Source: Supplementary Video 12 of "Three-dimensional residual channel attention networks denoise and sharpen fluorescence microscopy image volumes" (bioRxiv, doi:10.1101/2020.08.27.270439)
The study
The authors adapt a neural network (RCAN) to 3D fluorescence volumes and test it for denoising and resolution enhancement in fixed and live cells.

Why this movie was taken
It applies a network trained on expansion microscopy images of immunostained microtubules in fixed U2OS cells to a different, live cell type. A Jurkat T cell transiently expressing EMTB-3XGFP, which labels microtubule filaments (grey; brighter means more signal), is on a coverslip coated with anti-CD3 antibody, which mimics an antigen-presenting cell. Both panels show the same cell in side view (axial maximum intensity projection): top, deconvolved instant SIM ("Decon iSIM"); bottom, the network's prediction from it ("RCAN"). The coverslip is presumably at the lower side of each panel; it is not labelled. Volumes are 12.3 s apart, 35 frames, clock 0.0 to 418.2 s. Scale bar 2 µm.

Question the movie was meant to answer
How are the microtubules and the cell's outline arranged over time on an activating surface, and how do the two image versions compare?

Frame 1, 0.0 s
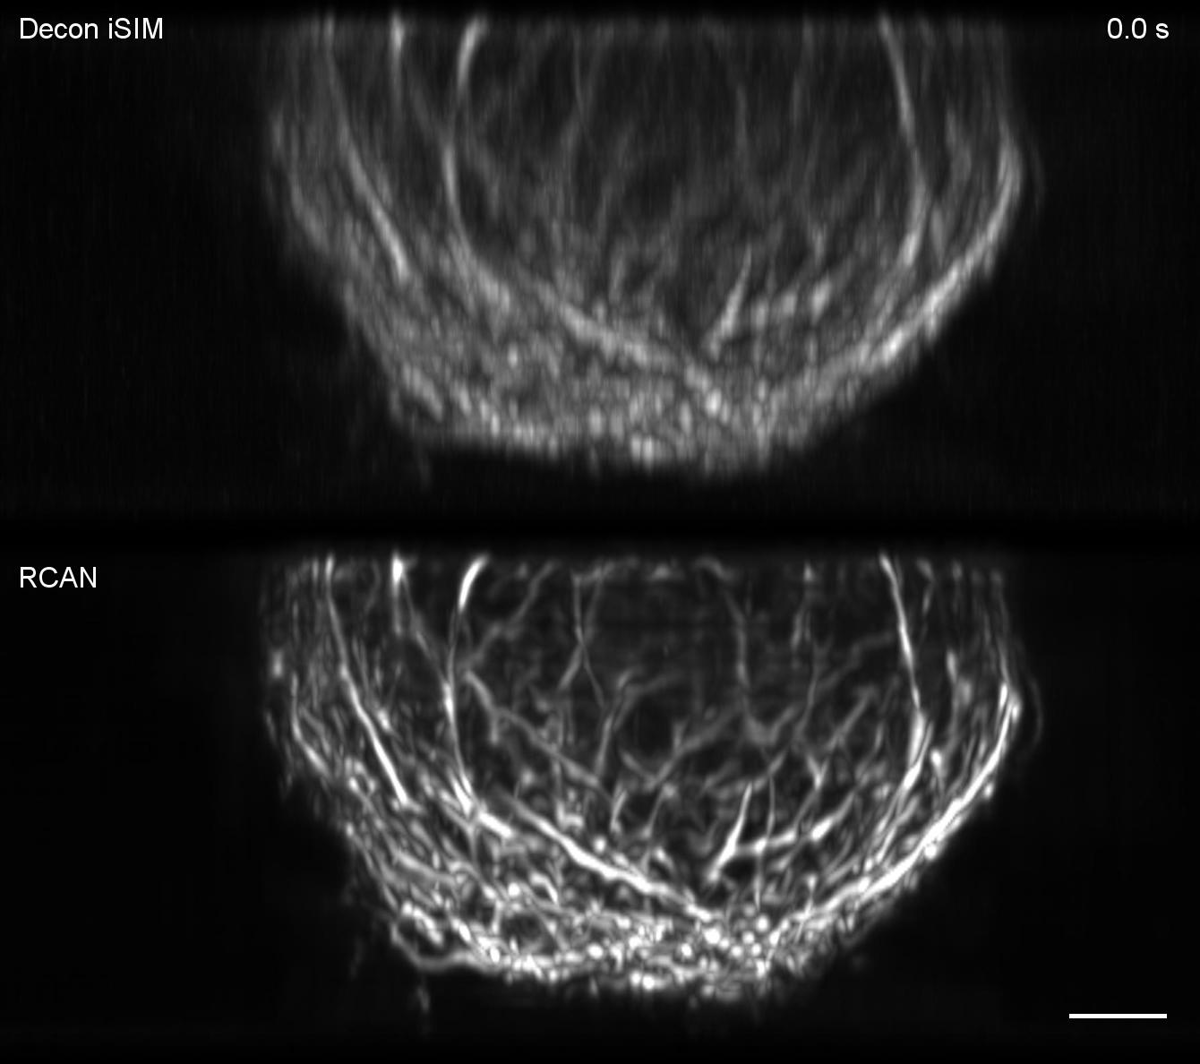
A Jurkat T cell is meeting a surface that imitates an antigen-presenting cell: anti-CD3 cross-links its T cell receptors, and EMTB-3XGFP, a microtubule-binding domain, decorates its microtubules. In T cells generally, receptor signalling drives actin-based spreading into an immune synapse, while membrane-anchored dynein pulls on microtubules and draws the centrosome toward the contact within minutes, including in Jurkat cells on anti-CD3 glass (PMC7817182). The movie can test whether the contact widens and the array reorganises during seven minutes.

The cell faces the coverslip with a slightly tilted, blunt base, about 7–9 µm across beneath a body about 15 µm wide, so spreading has hardly begun. Nothing marks the coverslip, so how much of this base touches it, and since when, is unknown. Microtubules run down the cell's flanks as long, curved bundles and crowd into a dense layer at the base. Several bundles converge just above it, off-centre, perhaps near a centrosome already close to the synapse, though projection could superimpose unrelated filaments. They surround a sparsely labelled interior that is probably the nucleus, with filaments passing over it. The cell's top lies outside the imaged volume.

RCAN resolves the hazy basal layer into separate filaments and puncta. The major bundles match iSIM; the finest interior strands, predicted by a network trained on fixed U2OS cells, are less certain.

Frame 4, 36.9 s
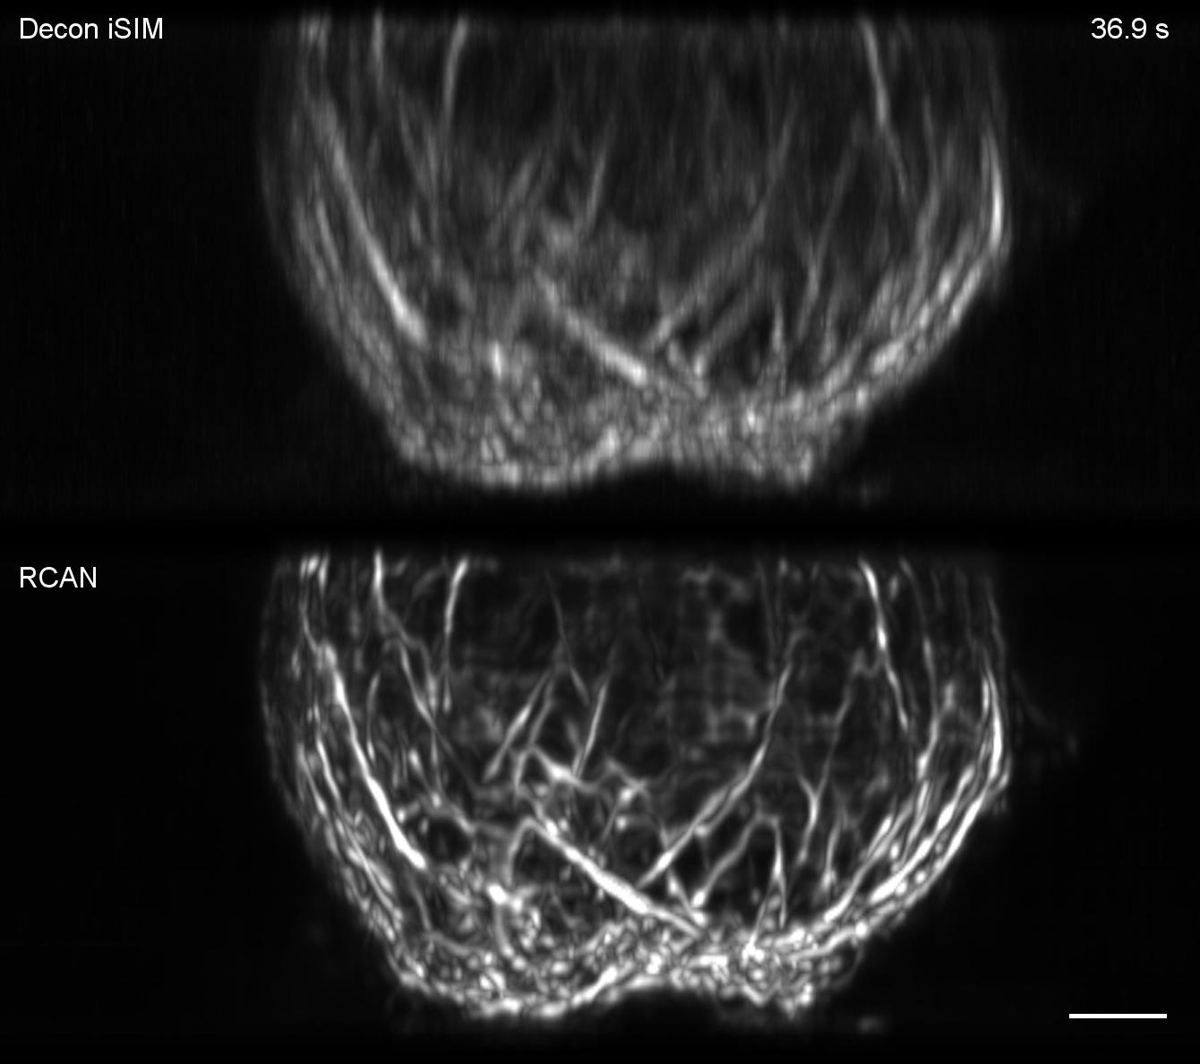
The T cell presses two parts of its underside down while the middle holds back, so its base becomes notched. From 12.3 to 36.9 s the lobes on either side descend by about 0.5 µm in both image versions; the middle rises at most about 0.15 µm and then returns, leaving a notch about half a micrometre deep. This looks like contact forming at separate places, with actin-driven protrusion a likely motor, rather than a membrane pulled inward. In other T cells, dynein captures microtubule ends at the synapse and pulls the centrosome toward it; such a pull, or actomyosin tension, could still hold the middle up. A small pit would be hidden by its surroundings in this projection, so the notch must run right across the line of sight.

The dense base widens by less than 1 µm, to about 8–9 µm. From one flank, a thin loop of reporter swells outward to about 1.5 µm by 24.6 s and fades by 36.9 s, probably a microtubule bent into a brief membrane bulge.

The thick diagonal bundle still ends just above the notch, and straight filaments now fan upward beside it, strengthening the case for an organising centre there. One long filament on the flank nearer the bundle's upper end has lost its lower stretch, probably by disassembly, though bundle rearrangement is possible. Such remodelling within tens of seconds suits dynamic microtubules.

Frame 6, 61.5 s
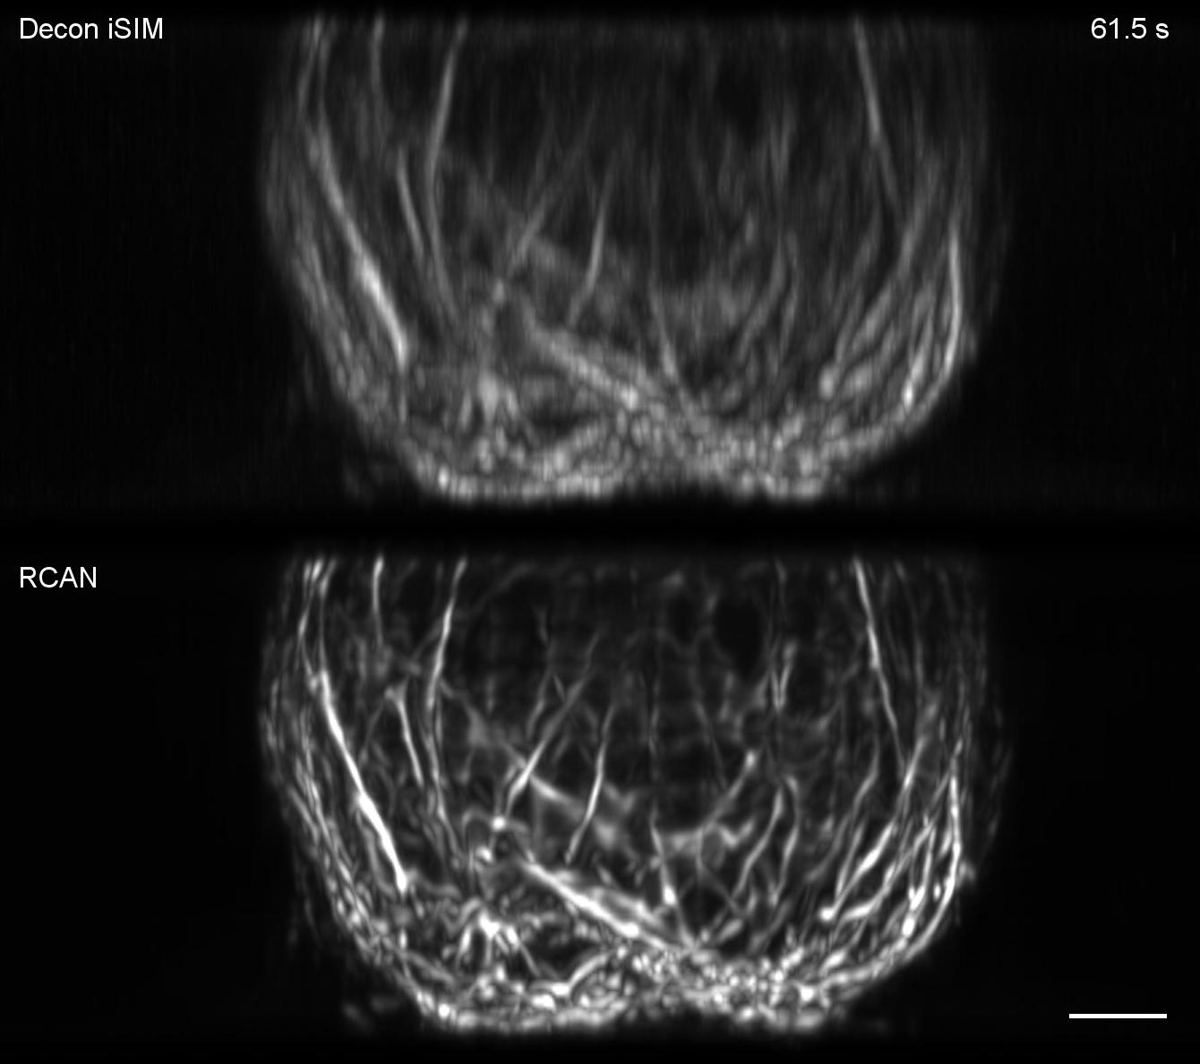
The T cell now brings the middle of its base down to join the lobes: the middle descends by about 0.45 µm in 25 s, roughly twice as far as the lobes, and the notch becomes shallow in both versions. Contact therefore spreads from the first low points into the gap between them. This argues against a sustained dynein pull deepening an invagination; spreading or the release of cortical tension fits better, though the force is a guess. The dense base stays about 8.5–9 µm wide. Beyond it, a faint diffuse signal close to the coverslip now stands out against the flanks, probably unbound reporter in a thin spreading margin.

Above the base the microtubules keep rearranging. The upper end of the thick diagonal bundle sinks by nearly 1 µm and the bundle splays into strands. A long filament that slanted across the cell from near its lower end disappears by 49.2 s, through disassembly or movement, and a steeper one now stands nearby. On that side the bright flank bundle shifts inward while the lower flank fills out.

Short filaments now radiate from a bright spot over the opposite lobe, about 2 µm above the base. This is a rival centrosome candidate, so my case for the site near the notch was too strong.

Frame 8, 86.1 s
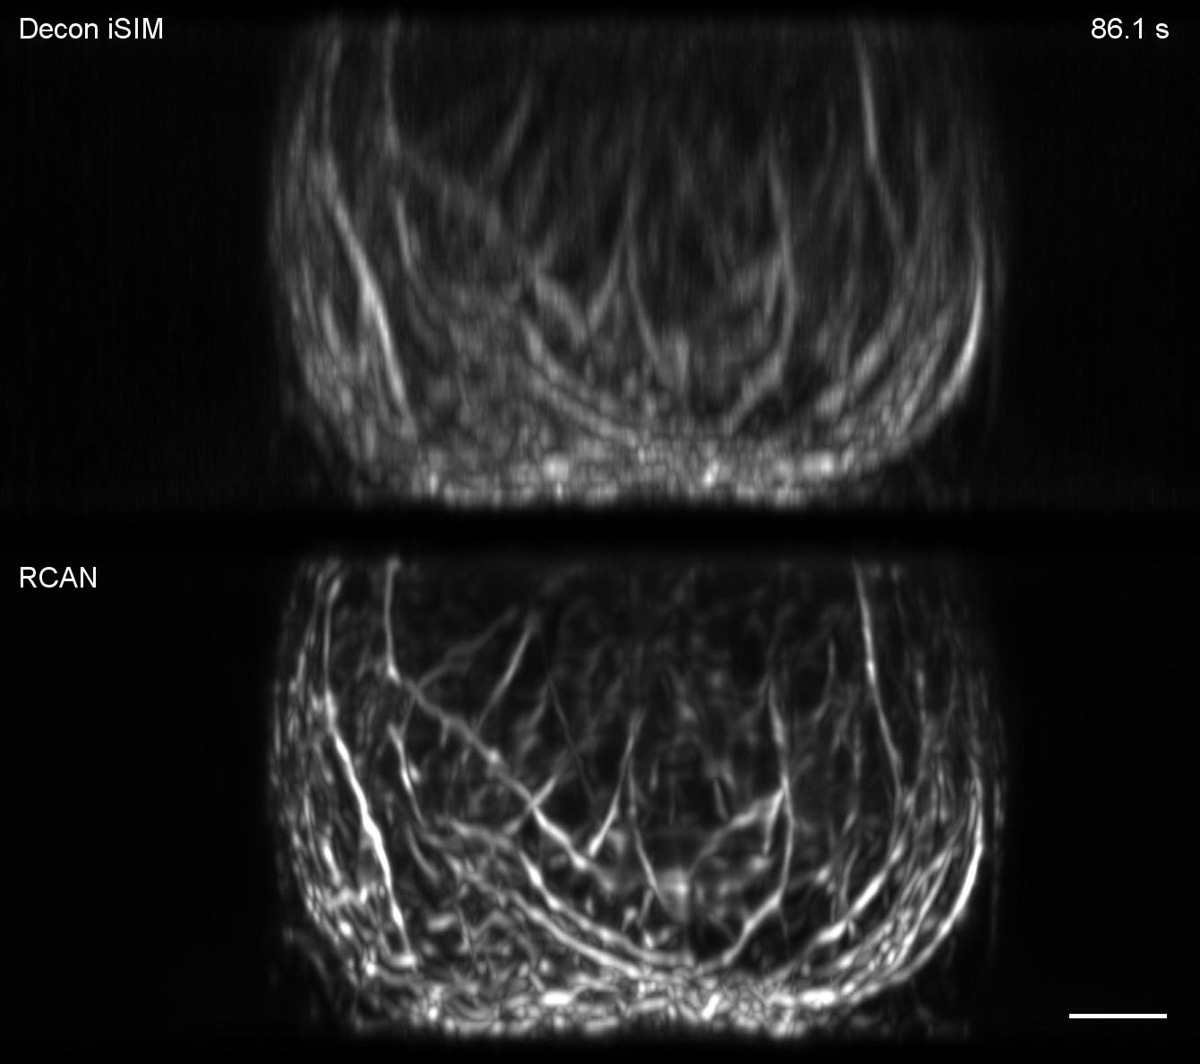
The cell settles onto the activating surface: the notch shrinks to about 0.2 µm and, at 86.1 s, the base broadens to roughly 9–11 µm as the lower flank fills outward. Both versions show this, and the dense base has widened by about 2 µm since the start, so modest spreading is under way, although the microtubules only approximate the membrane edge. The faint diffuse signal along the coverslip, probably the thin margin itself, strengthens on both sides, about twofold over the signal higher up.

The bright flank bundle extends about 1.5 µm farther down by 73.8 s while its upper part stays nearly in place. Plus-end growth could cover that distance in 12 s, though sliding within the bundle is possible. The thick diagonal bundle separates into two strands curving along the base, and a long filament becomes continuous from the upper flank across the interior.

The star-like cluster is unrecognisable by 73.8 s, so my rival centrosome was more likely a transient crossing of filaments. Curved strands from both sides now meet just above the mid-contact; that could reflect a centrosome there or a cage around the nucleus.

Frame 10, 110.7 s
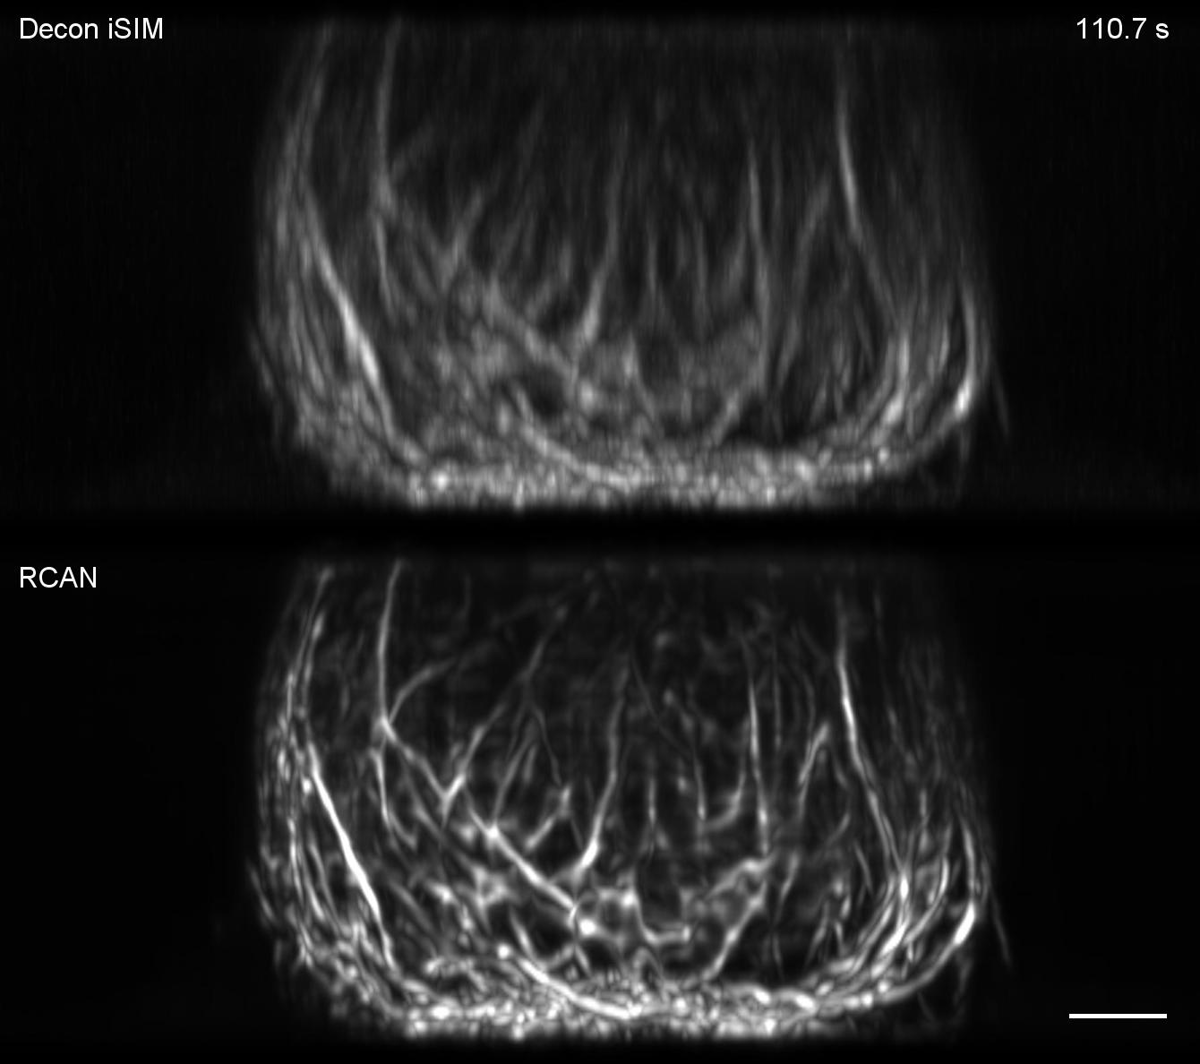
The cell flattens and spreads a little more. By 110.7 s the shallow notch still present at 98.4 s is nearly gone, and the basal layer is continuous over about 10 µm in both versions. This strengthens the case for real spreading, probably driven by actin, though still modest. The lower flanks also steepen, and a few faint filaments splay outward beside one of them, perhaps microtubules entering a spreading edge.

Microtubules above the contact descend too: the kink in the long interior filament sinks about 1 µm in 25 s, mostly in the first 12 s, and the brightest part of the opposite flank bundle drops similarly. Descent at both sites suggests the cell body settling; dynein pulling on the array could contribute, and this view cannot separate them.

The long interior filament's bright lower stretch now forms the most prominent diagonal, above the older diagonal strands that have sunk into the base. Its lower end drops about 1 µm to a bright spot roughly 2 µm above the base, where other filaments meet. It is another centrosome candidate, but the earlier star vanished within seconds, so persistence is the test.

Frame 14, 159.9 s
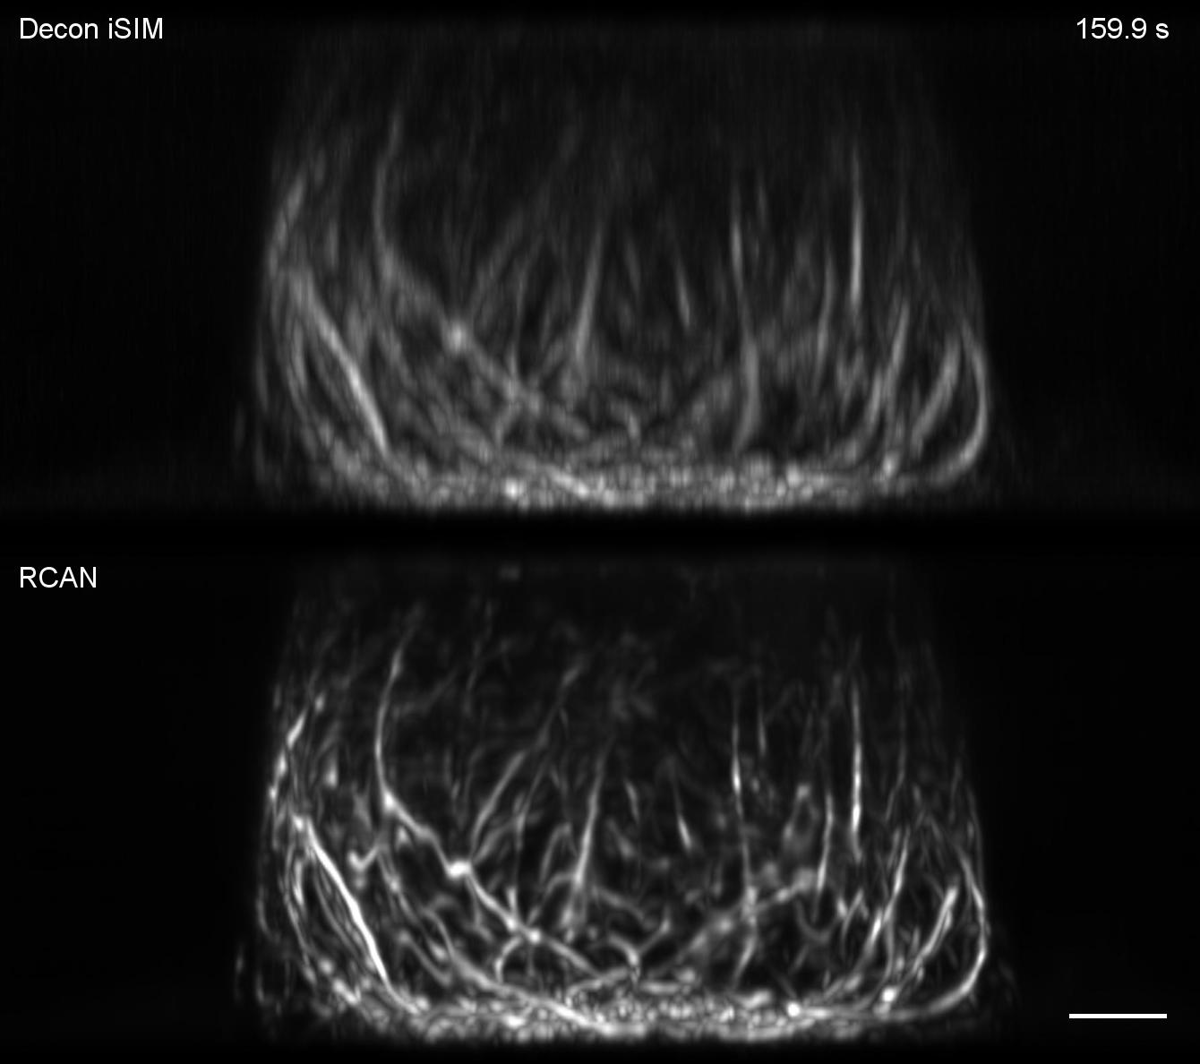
The T cell keeps flattening: its base stays put while the microtubule network above sinks and the lower flanks spread. The V-junction below the kinked long filament descends steadily by about 1.3 µm in 49 s in both versions, the kink itself similarly, and the central steep filament's lower end by about 1 µm. Because separate structures sink together, the cell body is probably settling as actin widens the contact, though dynein pulling the array down could add to it. The basal layer now merges with the lower flanks over roughly 11–12 µm, and one flank bundle bends sharply into it. Beyond it, faint diffuse signal along the coverslip now reaches both limits of the 25 µm view. This is probably unbound reporter in a thin margin far wider than the dense microtubule base.

The upper cell loses more than half its signal over the movie so far, against about a quarter for the whole cell, consistent with microtubules leaving that region; uniform bleaching alone would not do this.

The bright spot under the diagonal bundle fades by 147.6 s, weakening that centrosome candidate. The V-junction persists, now about 3 µm above the base with filaments meeting from several directions; it could be a centrosome approaching the synapse, or microtubules crossing around the nucleus.

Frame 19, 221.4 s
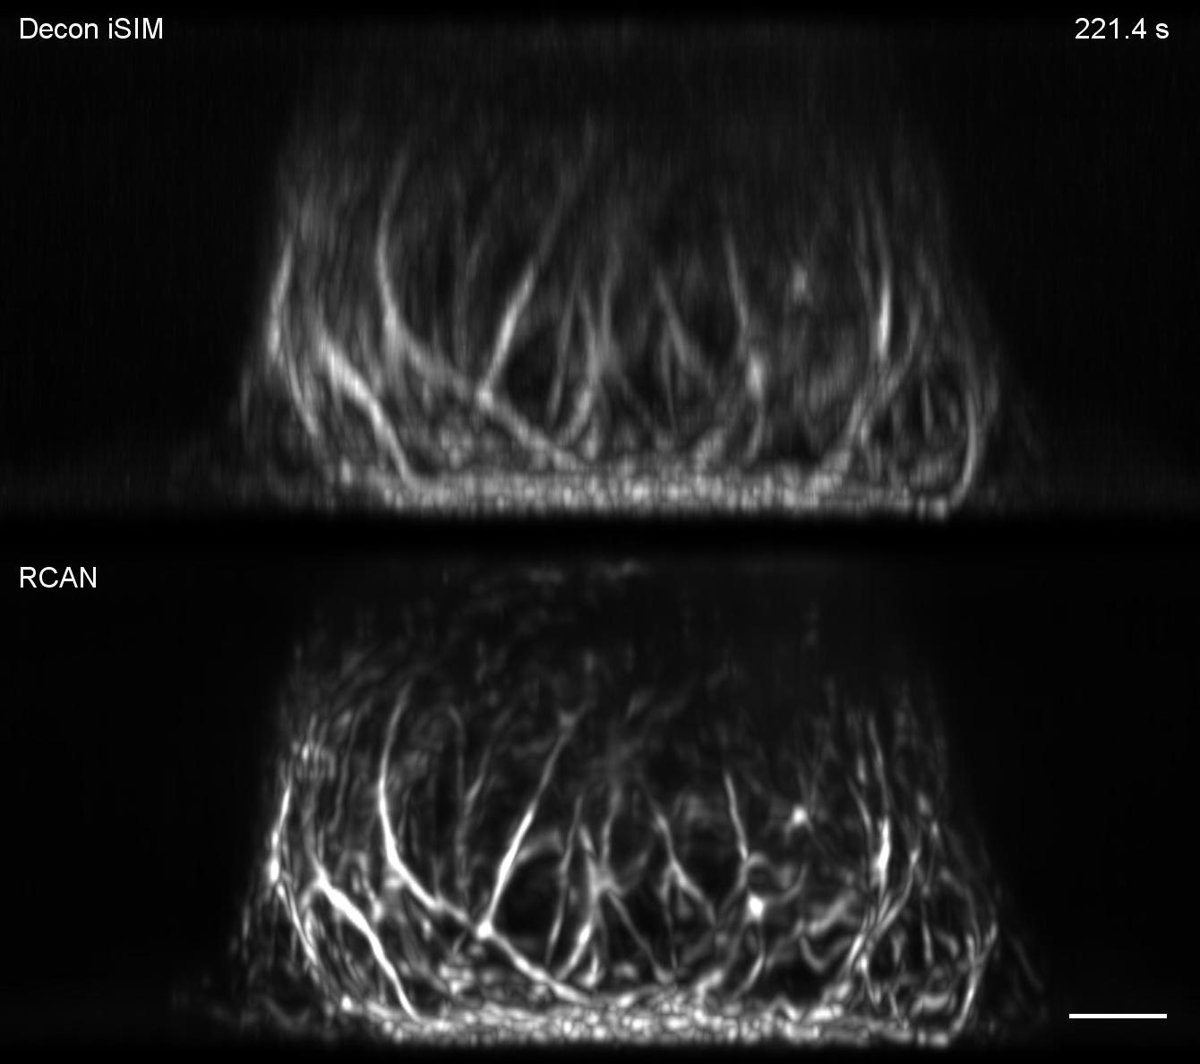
The T cell continues to flatten, but the array above the contact no longer sinks evenly. The V-junction drops by about 1.25 µm in 61 s, nearly all of it by 209.1 s, to roughly 2 µm above the base; the kink above it falls about 1 µm and the bend in the flank bundle about 0.8 µm. On the other side of the interior, a bright spot where filaments meet, clear by 209.1 s, stays almost level nearly 3 µm up. Settling of the whole cell body still explains much of the descent, but the uneven drop leaves room for local pulling, by dynein for example, or for changes in the bundles themselves.

The basal layer becomes thinner and straighter across about 12–14 µm in both versions. Sparse filaments splay beyond it at both edges to about 18 µm overall, giving the cell a skirted outline; these are probably microtubules entering an actin-driven spreading margin.

The junction's persistence keeps it a centrosome candidate, but the kinked bundle runs through it toward the base, so it may be a crossing, and the opposite spot is a rival. The faint strands rising from the junction become one bright, straight bundle nearly 5 µm long, perhaps by crosslinking or alignment, beside dark spaces consistent with microtubules caging a nucleus.

